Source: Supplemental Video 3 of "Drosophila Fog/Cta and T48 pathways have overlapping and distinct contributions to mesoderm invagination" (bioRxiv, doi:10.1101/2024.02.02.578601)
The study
The authors film living Drosophila embryos lacking either Cta (a Gα12/13 protein acting downstream of the ligand Fog) or T48 (a transmembrane protein), and ask what each pathway contributes to myosin activity and tissue shape in early development, including the stage when the mesoderm normally folds inward.

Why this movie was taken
It is one of the example cta mutant embryos, to be compared with a control. cta is a maternal-effect gene, so the embryo comes from a mutant mother. It carries two copies of sqh::GFP (myosin II, green) and one copy of Gap43::mCherry (cell membranes, magenta). Single panel; confocal, ventral side facing the viewer. Each frame is a maximum-intensity Z-projection of the apical surface of ventral mesoderm cells. Frames are 33.6 s apart; 91 frames, about 50 min. No clock is visible in the first and last frames. The legend gives a 10 µm scale bar, but none is visible in those two frames.

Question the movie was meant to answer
How do myosin, cell shapes and the ventral tissue surface change over time in an embryo without maternal Cta?

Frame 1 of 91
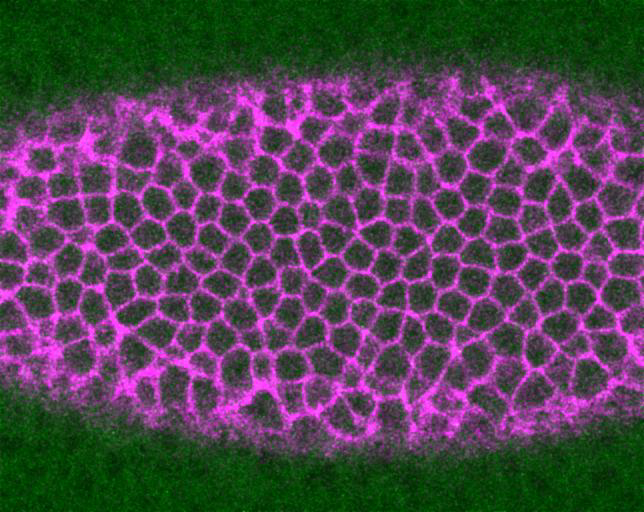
The ventral surface of this embryo is a single-layered epithelium of newly formed cells, among them the future mesoderm. Normally, Twist and Snail equip these cells to constrict their apices. Secreted Fog acts through receptors and Cta, while T48 helps recruit RhoGEF2 to the apical membrane. Both routes promote Rho1 and Rho kinase activity, which activates myosin II. In wild-type embryos, myosin then pulls on the apical actin network in pulses, and adherens junctions link the cells' contractions into a tissue-wide mesh that folds the mesoderm inward. Without maternal Cta, the Fog route is broken at its G protein, so the movie asks how far T48 and any other inputs can drive and coordinate contraction.

At this moment the tissue appears to be before the onset of constriction. Gap43::mCherry outlines a continuous sheet of polygonal apices with no furrow, and Sqh::GFP is only faint and diffuse inside them, without apical patches or fibres. The epithelium continues beyond the outlined sheet: the diffuse Sqh::GFP there is broken by rows of nucleus-sized dark gaps, so it comes from cells on the curving flanks whose membranes are poorly captured. Apical areas already vary somewhat, but small cells lie scattered among larger ones without myosin enrichment, so this is probably ordinary packing variation. Because control embryos would also look quiet before constriction, this state does not yet reveal a cta defect.

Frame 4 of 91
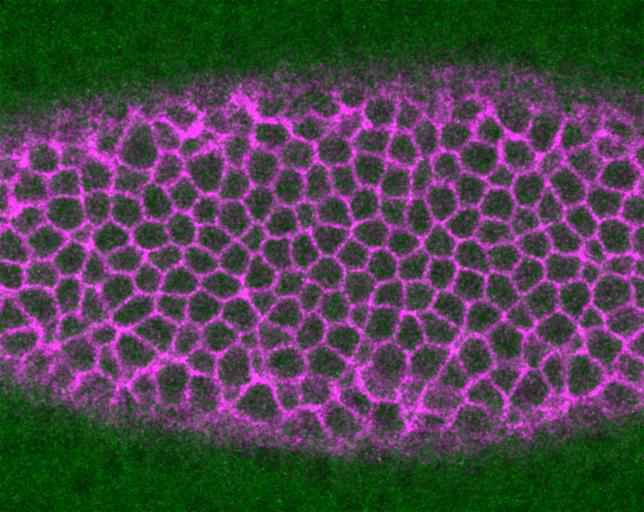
The ventral epithelium is still before organised constriction about 100 s later. Most cells keep their neighbours and their apices stay spread, while Sqh::GFP remains diffuse, with no medioapical patches or fibres. A few already small cells do narrow, including a pair in the close-packed sheet beside larger neighbours that barely change, so individual apices are fluctuating without the tissue shrinking together.

Without detectable myosin in these cells, the narrowing could reflect weak contractility below detection, a push or pull from neighbours, or membranes settling after cellularization. A slight shift in the depth captured by the projection could also change apparent area on this curved surface. In other embryos, weak, unratcheted area fluctuations precede the Twist- and Snail-dependent phase, so this uneven behaviour cannot yet be attributed to loss of Cta. The useful test will be whether such cells gain myosin and hold their smaller area.

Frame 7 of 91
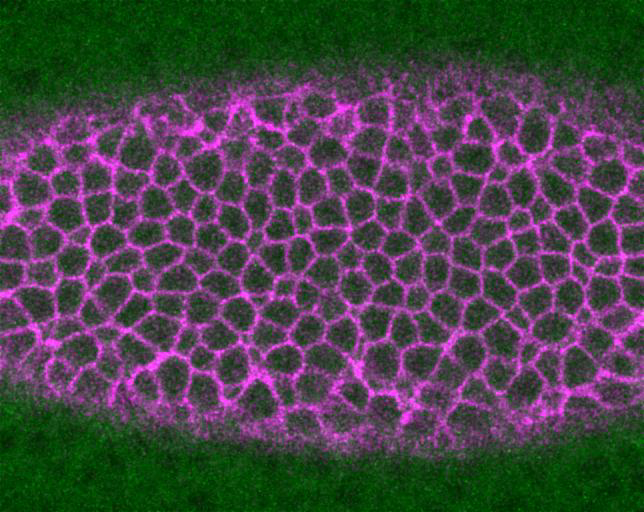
The ventral epithelium still has no organised contractility, but some of its scattered small cells are now losing area steadily. Several narrow over successive frames without rebounding, including one wedged between broad neighbours, while those neighbours stay open and the sheet neither furrows nor draws toward the midline. This goes beyond the fluctuation described earlier, although about 100 s is too short to show that the reduction is stabilised.

Sqh::GFP remains diffuse in the shrinking cells, so medioapical myosin is not visibly driving the change. Weak contractility below detection is possible, as is passive squeezing by expanding neighbours; tapering of these cells through the projected depth could exaggerate it. In other work, fog and cta mutants constrict unevenly, with constricting cells intermingled with wide ones. This scatter could foreshadow that, but without a control at this stage it could equally be normal early variation.

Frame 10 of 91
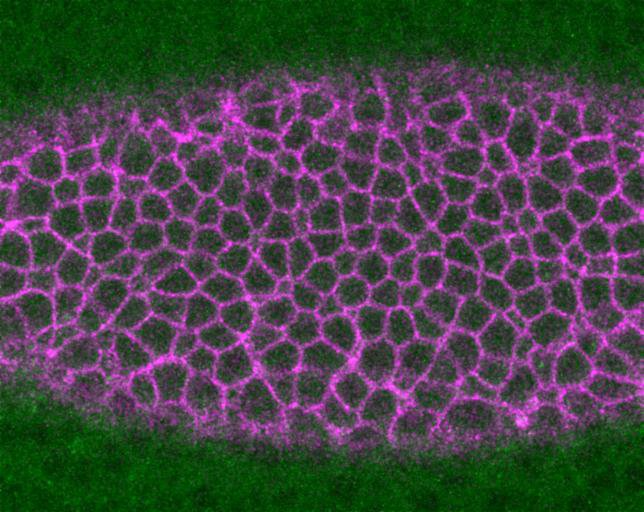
The ventral cells are still adjusting their apices individually, while the first hints of apical myosin appear toward one flank. In the central sheet the area changes run in both directions. In a cluster of small cells, one apex closes further while the small cell touching it stays open or widens slightly; another small cell, beside a large oval neighbour, reopens over the same 100 s. A few, including one near the middle, remain tightly narrowed, and apical areas across the sheet are becoming more unequal than at the start.

Such opposing changes suggest that neighbours are trading apical area, with no shared contraction yet. Sqh::GFP stays diffuse in these narrowing and widening cells, so no detectable medioapical myosin distinguishes them. By contrast, a few faint Sqh::GFP specks now stand out in cells near one flank. They are small and scattered, but they could be the first apical clusters assembled without Cta. The sheet keeps its width and its broad cells stay open, so any contraction they produce is not yet visible.

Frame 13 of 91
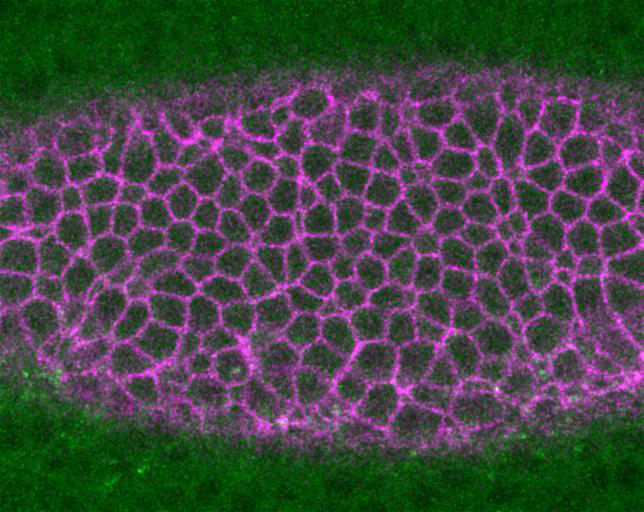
The ventral cells are starting to concentrate myosin, but only locally and without a shared contraction. Discrete Sqh::GFP clusters multiply over about 100 s in a loose band of cells along one flank, first toward its two ends and then between them. One apex carries a spot through the last two frames, while a spot elsewhere is gone a frame later, as expected for early, unstable clusters. Similar clusters lie just beyond the outlined sheet, where nucleus-sized gaps show that the epithelium continues, so they are probably apical myosin too. The intact T48 route or other Rho1 activation could supply them. None yet forms a fibre linking cells.

Meanwhile, a cluster of small apices away from that flank becomes tighter, with little change in the broad cells around it and no comparable Sqh::GFP spots. Narrowing there and visible myosin therefore do not coincide, and those cells may lie outside the contractile mesoderm. A few cells toward the ends of the flank look more stretched, possibly from local pulling, though surface curvature could contribute. The sheet has no furrow, and the cta effect remains unresolved.

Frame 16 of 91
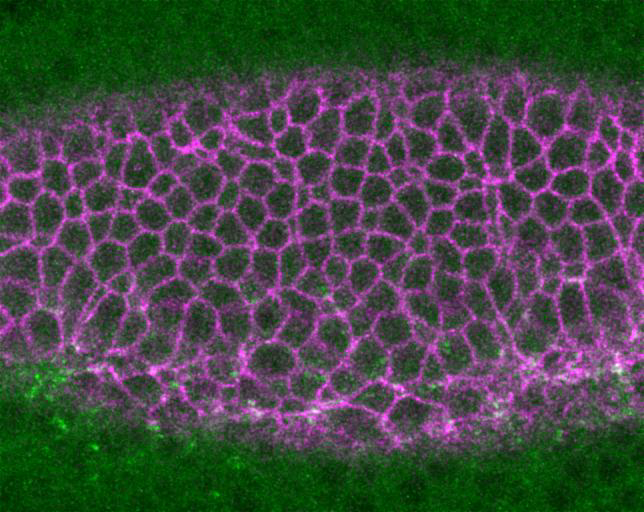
The ventral epithelium now has its first convincing build-up of myosin, concentrated along one flank and reaching unevenly into the cells beside it. Sqh::GFP gathers there into more numerous patches, some overlapping bright, crowded Gap43::mCherry membranes. In the neighbouring rows, patches appear inside scattered apices, and several change from one frame to the next while adjacent cells stay dim. This is compatible with early pulsed activation, probably through T48 or other Cta-independent Rho1 inputs, although sampling is too coarse to follow pulses.

Several cells beside the flank lengthen toward it, and a few junctions straighten, suggesting that contraction there is beginning to pull on less active neighbours; surface curvature may add to their stretched outline. The contractile mesoderm may therefore lie nearer this flank than the middle of the view, so the small central apices may not be constricting mesoderm. No furrow or continuous myosin mesh is visible, and without the control, this patchiness cannot yet be assigned to loss of Cta.

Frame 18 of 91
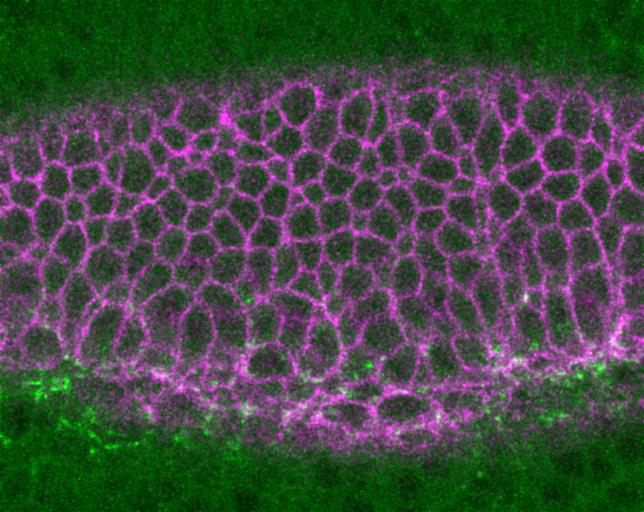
Myosin near the flank is progressing from separate patches toward short linear assemblies, so the contractile apparatus is strengthening where it first appeared. Over about 67 s, Sqh::GFP becomes denser at both ends of the flank, with thin fibre-like strands at one end. Some strands extend past the clearly outlined cells, into cells whose membranes are poorly captured at that depth.

Cells bordering the flank stretch further toward it, most clearly near one end, as expected if less contractile neighbours are being pulled, although surface bending could also lengthen their outlines. Within the band, a few apices stay open as flattened ovals beside crowded membranes, so narrowing looks uneven. Cta-independent Rho activation, probably including T48, may be assembling myosin without recruiting every cell equally. The strands remain separated by gaps, and a control is still needed to attribute this patchiness to loss of Cta.

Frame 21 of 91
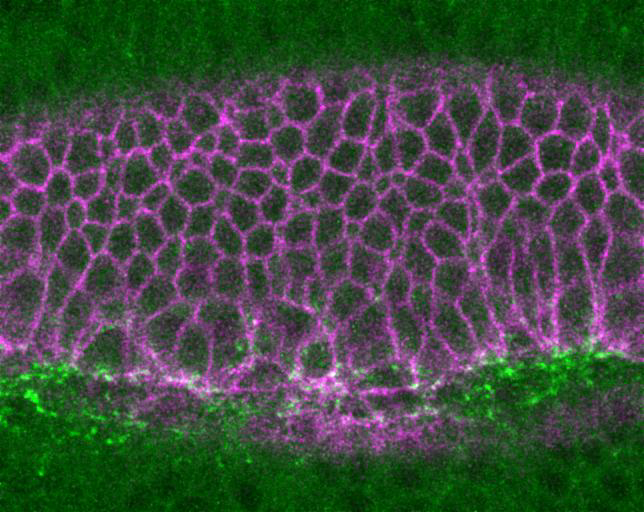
Myosin contraction is intensifying along the flank and now appears to be gathering the tissue inward, but unevenly along the embryo's length. Over about 100 s, Sqh::GFP fills in at both ends of the band as dense clusters and short strands. Between them, Gap43::mCherry membranes stay crowded with sparser myosin, and the open ovals noted earlier flatten to slits. At the ends, membrane outlines fade where myosin is strongest, behind a sharpening curved margin. The surface has probably begun to indent there, carrying apices out of the captured depth, though depth selection alone could contribute.

Near one end, a marginal cell that held apical Sqh::GFP patches shrinks to a small remnant, so here myosin and apical narrowing do coincide. Its neighbours elongate into narrow columns converging on the margin, consistent with less contractile cells being pulled. Cta-independent Rho1 activation, probably including T48, can therefore support substantial contraction; whether the gaps reflect missing Cta still needs the control.

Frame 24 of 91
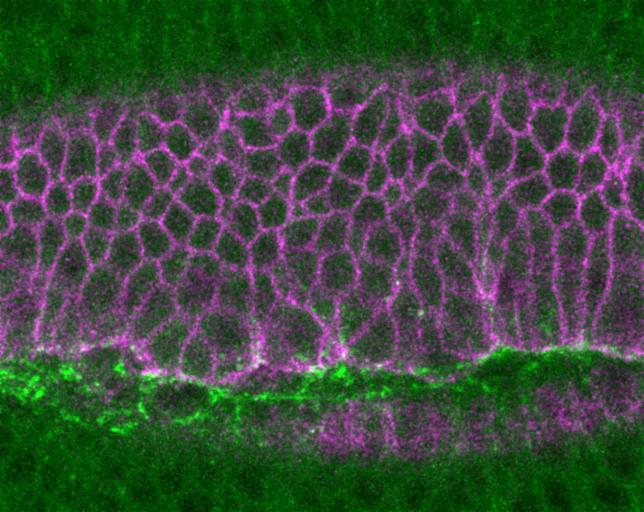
The mesoderm's myosin is joining into a mesh along the length of the band, and the tissue is probably folding inward around it. The previously sparse middle changes within about 100 s: its crowded membranes and flattened slits give way to a strip of Sqh::GFP, crossed by a thin strand that connects toward the dense ends. A small round cell at the margin collapses to a wedge where myosin accumulates, again pairing contraction with apical loss.

Gap43::mCherry now appears more clearly beyond the strip, probably from cells on the opposite side of a groove, although a change in captured depth could contribute. Cells on the near side form longer, straighter columns ending at the margin, as expected if tension is pulling on rows farther out.

Constriction remains uneven: near one end, a broad oval apex stays open with myosin strands around it. In the study's control embryo, myosin just before furrow closure fills the band along its whole length; here the mesh is open and some stretches stay nearly empty. That matches the uncoordinated constriction known when Fog signalling is lost [PMC7054018]. T48 and other Cta-independent inputs can thus probably link contraction across the tissue without recruiting every cell.

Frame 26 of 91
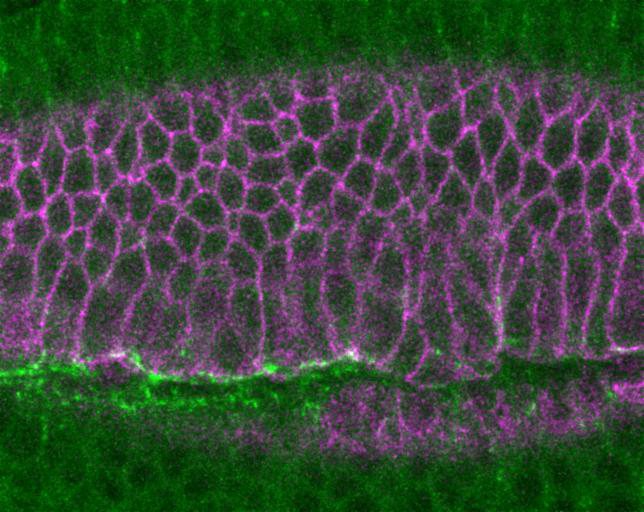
The mesoderm is continuing to fold inward, and its contractile surface is being carried out of view unevenly along the embryo. Within about 67 s, the broad patchwork of Sqh::GFP at one end collapses to a thin line along the groove margin with weaker signal beyond it, and the oval apex that had stayed open flattens to a dark slit. It may be constricting late, or simply tilting as the surface bends.

Toward the other end, Sqh::GFP along the margin fades to a dark gap, while Gap43::mCherry outlines from the opposite side sharpen and lie close to the near-side cells. Myosin has more probably sunk below the captured depth with its apices than disassembled, though this movie cannot exclude disassembly.

Broad, rounded cells bordering the groove lengthen into columns, so the stretch now includes cells that had lagged. Without Cta, the remaining Rho1 inputs evidently still support substantial folding, although its timing and evenness need the control.

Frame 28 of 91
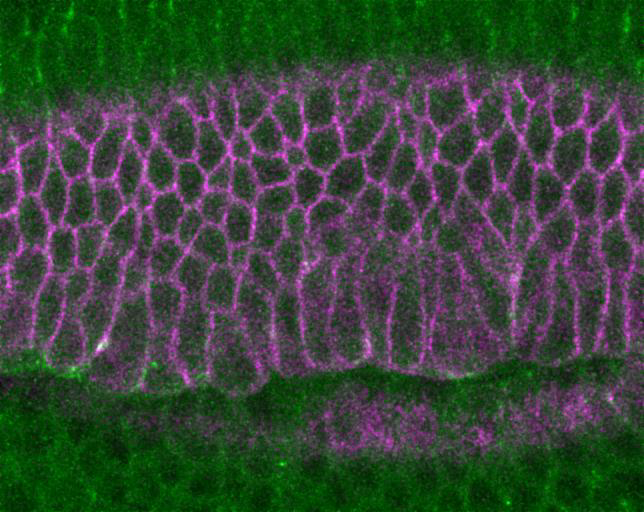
The folding mesoderm is drawing in the rows behind its contractile band, and the end of the furrow that lagged is catching up. There, the Sqh::GFP patchwork beyond the margin vanishes within about 34 s. The marginal line breaks into segments, then dwindles to scattered patches as blunt-ended cells advance over its former position. Loss of myosin together with cell advance supports internalization of the contractile apices, though the projection still cannot exclude disassembly.

A small spot of Sqh::GFP and bright membrane at a cell boundary shows the flow: it moves toward the groove in both steps, by roughly a cell width each time, while the boundary behind it straightens. Cells nearer the groove lose their outlines at the edge. The newly marginal cells carry little myosin, so they are probably being pulled by the mesoderm, perhaps helped by pushing from lateral tissue. Toward the other end, the margin barely advances. Folding without Cta therefore remains uneven along the embryo but is not stalled.

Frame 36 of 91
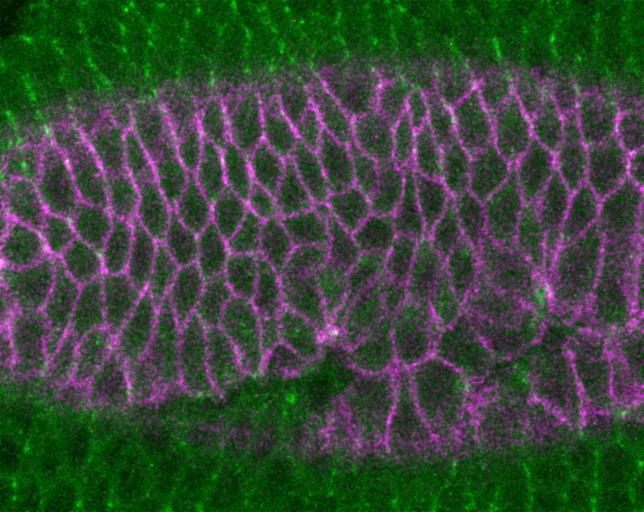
The furrow is closing, with the two flanks of the ventral epithelium meeting over the contractile mesoderm that sank from view. Over about 4.5 min, opposite-side cells go from smeared membranes to short parallel outlines and then whole polygons as they rise into the captured depth. They first abut the near-side cells midway along the groove, then toward the end where the margin had barely advanced. A dark pocket persists toward the other end, so closure is patchy.

Near-side columns at the new contact shorten into broader polygons, as expected if the mesoderm's pull eases. These cells were stretched but never visibly constricted, and they stay at the surface. They may be mesectoderm, which normally borders the closed furrow, or lateral mesoderm left outside; internalization is therefore not shown to be complete. Sqh::GFP remains mostly as foci where membranes converge, perhaps where apices are still being drawn in.

In lateral cells on both flanks, Sqh::GFP streaks continue cell boundaries and become stronger. They run across the embryo's long axis, like the polarized junctional myosin known from germband extension, so this polarity develops without maternal Cta. Its loss has also not prevented closure along much of the visible furrow.

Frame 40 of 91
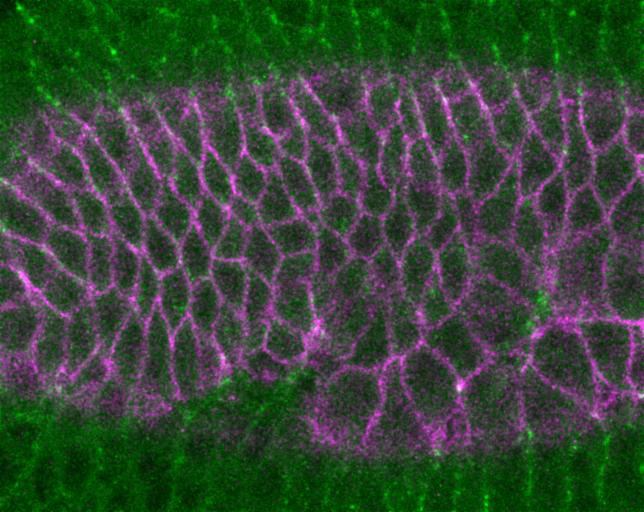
The flanks of the ventral epithelium are sealing toward the end where closure was already advanced. Within about 2 min, the dark slit between them disappears, and broad opposite-side cells now share a continuous seam with the near side. A straight, bright line of Gap43::mCherry marks part of this contact. A small Sqh::GFP cluster persists beside it, probably where the last constricted apical surface is being drawn in. At the other end, the pocket remains open and margin cells still fade into it, so closure stays uneven.

The sheet now begins to slide along the embryo's axis. Cells near the open end move about a cell width away from the sealed end, which barely moves, while opposite-side cells shift toward the midline. Rounded cells become slanted and elongated, and their boundaries line up into long oblique files, some carrying brief Sqh::GFP enrichments. Narrowing across the midline with stretching along it fits the onset of germband extension, which in wild type starts as the mesoderm seals [PMC4636290]; pull from the unfinished furrow may add to it. No clear neighbour exchange is resolved.

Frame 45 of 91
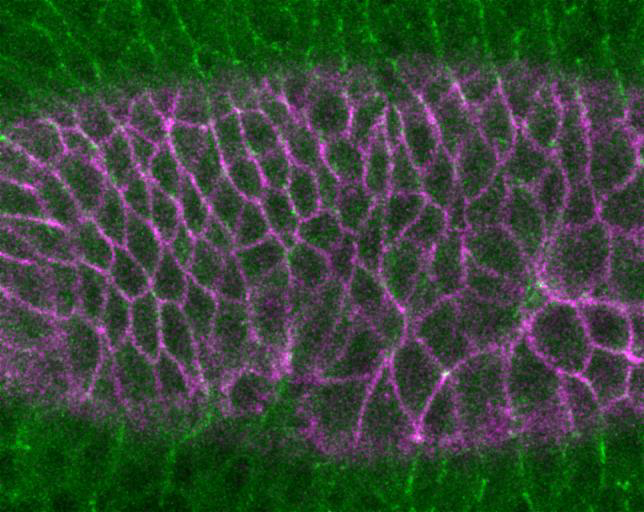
The ventral ectoderm is still closing over the furrow, and the lagging pocket is now narrowing. Over about 2.8 min, marginal cells advance toward it; Sqh::GFP clusters brighten at its mouth, then shrink to faint patches. The last contractile apices are probably being drawn in, though disassembly could also dim them. The pocket remains open, with a small rounded cell at its edge.

Where the flanks have sealed, the far-side cells push toward the near side and become more compact polygons. Sqh::GFP persists along the seam, so tension may still act there after contact.

The sheet continues to flow along the embryo's axis: cells near the open end travel more than a cell width while those near the sealed end move little, and the obliquely aligned files fan out toward the open end. At the same time both flanks move toward the midline by about a cell width, from opposite sides, so rolling of the embryo cannot explain the movement. This is convergence and extension, most simply early germband extension. However, I see no clear neighbour exchange, and pull from the unfinished furrow could contribute.

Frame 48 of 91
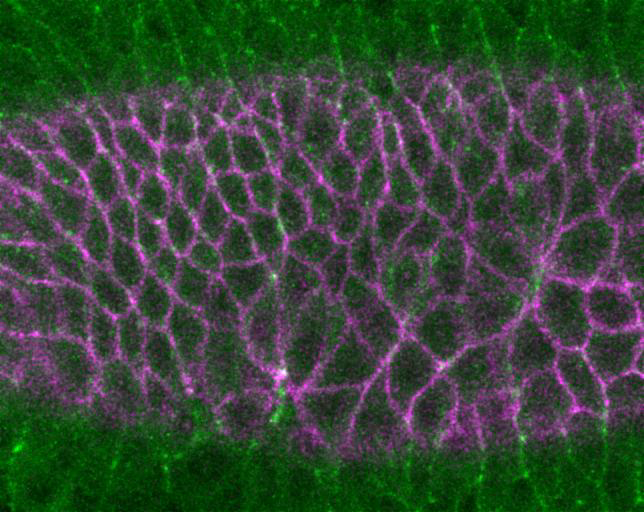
The ventral ectoderm is closing the lagging pocket to a narrow cleft. Over about 100 s, cell boundaries from both flanks draw together at its mouth into a bright Gap43::mCherry node, and a short Sqh::GFP streak persists just beyond it. This looks like a local purse-like gathering of the last contractile apices, probably helped by ectoderm moving in from the sides. Beyond the cleft, toward the open end, far-side cells are still dim, so sealing there is incomplete.

At the already sealed end, the concentrated Sqh::GFP at one seam junction spreads into a short line and far-side cells gain clearer outlines, suggesting that tension is being redistributed while those cells rise.

Cells past the cleft drift nearly a cell width farther from the sealed end, which barely moves, so axial stretching continues. Sqh::GFP spots on their oblique boundaries come and go, compatible with junctional pulses, but I still cannot identify a neighbour exchange.

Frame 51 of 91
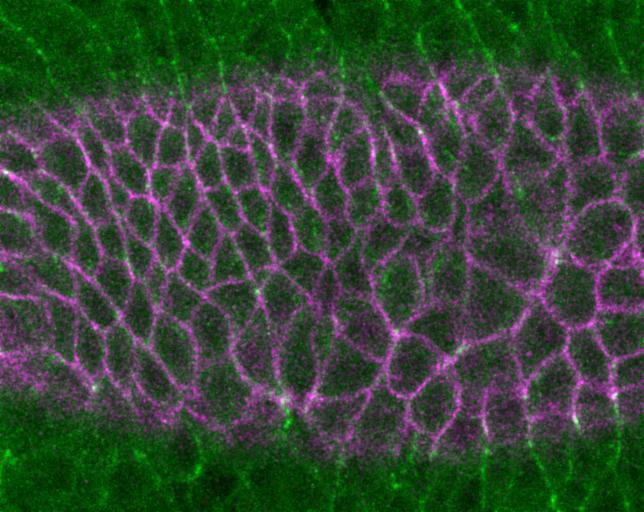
The ventral epithelium is now stretching along the embryo's axis in both directions. The sealed end, which had barely moved, drifts away from the cleft, while cells toward the open end move the opposite way, each by less than half a cell width in about 100 s. Opposing motion is hard to explain by sideways rolling alone. Near the open end, cells lengthen obliquely and their staggered boundaries line up into longer, straighter files, some with brief Sqh::GFP enrichments. Junctional tension could be aligning them before intercalation, but I see no resolved neighbour exchange.

At the cleft, the Gap43::mCherry node dims but a short Sqh::GFP streak persists. The small rounded cell beside it loses its outline while larger neighbours become clearer, suggesting that it is being drawn inward, or simply leaves the captured depth. Along the seam, Sqh::GFP again concentrates at junctions. Far-side cells near the sealed end carry stronger Sqh::GFP on boundaries crossing the long axis, consistent with ectodermal myosin polarity developing without maternal Cta.

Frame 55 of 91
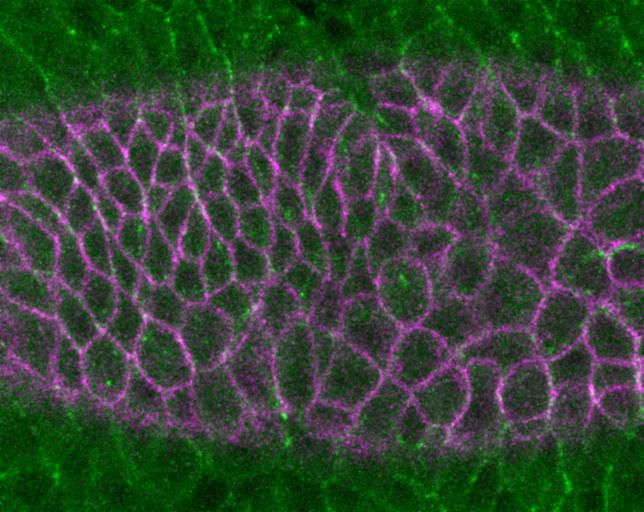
The seam between the flanks is relaxing, and cells beside it are entering mitosis. Over about 2.2 min, the long, taut seam breaks into scalloped boundaries, and its Sqh::GFP foci, including the one at the bright Gap43::mCherry junction, fade. The far-side cells stay joined to the near side, so adhesion now seems to hold the contact with less tension.

Several broad cells around the seam round up, among them stretched cells that bordered the groove and never visibly constricted. By the last frame, near one end of the sheet, Sqh::GFP forms a crescent inside two neighbouring small round cells. A curved cortical band in a cell that has just rounded is probably the start of a cytokinetic ring, the first here, so this rounding is most simply mitotic. If these surface cells are mesoderm that was not internalized, their division would be that of mitotic domain 10; mesectoderm or head cells are alternatives.

The cleft's node dwindles to a small Sqh::GFP streak. Across the sheet, boundaries converge on a deepening dark notch, and faint, narrow cells lie between the two. The cleft may therefore be partly a transverse fold. It could be the cephalic furrow, or an ectopic germband fold like those in fog mutants, where the germband extends but its posterior end cannot move away [PMC4636290].

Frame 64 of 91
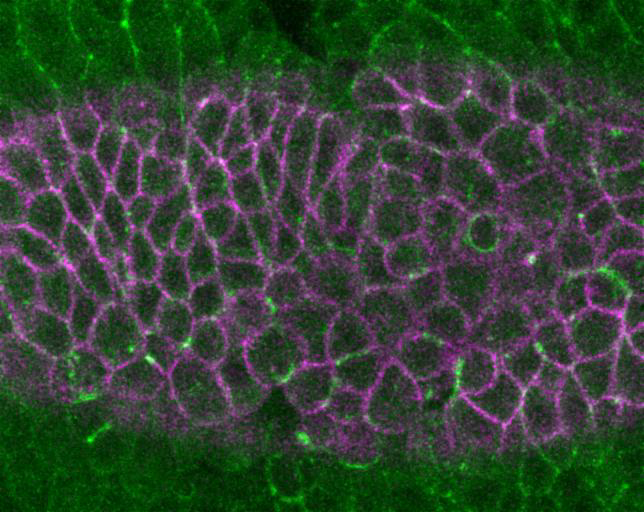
Cells left at the surface around the closed furrow are now dividing. The first Sqh::GFP crescents, near one end of the sheet, become rings and close to points within about 100 s, as cytokinetic rings should. More then appear across a broad zone: a large round cell near the seam stays intact for several frames, then Sqh::GFP forms a band across it and shortens between two smaller daughters. Similar bars appear in neighbours and across the notch.

These dividing cells have large, weakly outlined apices and lie several rows deep, between small-celled ectoderm on one side and compact ectoderm on the other. They look like the surface mesoderm that divides in the study's severe cta embryo, which does not fold. In the control, only a row or two along the closed midline, probably mesectoderm, divides, and about 10 min later relative to furrow closure. They are therefore probably mesoderm that failed to internalize, in mitotic domain 10. Some may instead be mesectoderm or head cells.

In at least two cells the ring is seen face-on and tightens to a smaller circle or a spot, so those divisions are probably perpendicular to the surface. Cytokinesis normally activates Rho1 through Pebble (Ect2), so its persistence fits a route independent of Cta. Cells in the oblique files mostly stay slender, while narrow columns still converge beside the notch. The seam's slackening may partly reflect mitotic rounding.

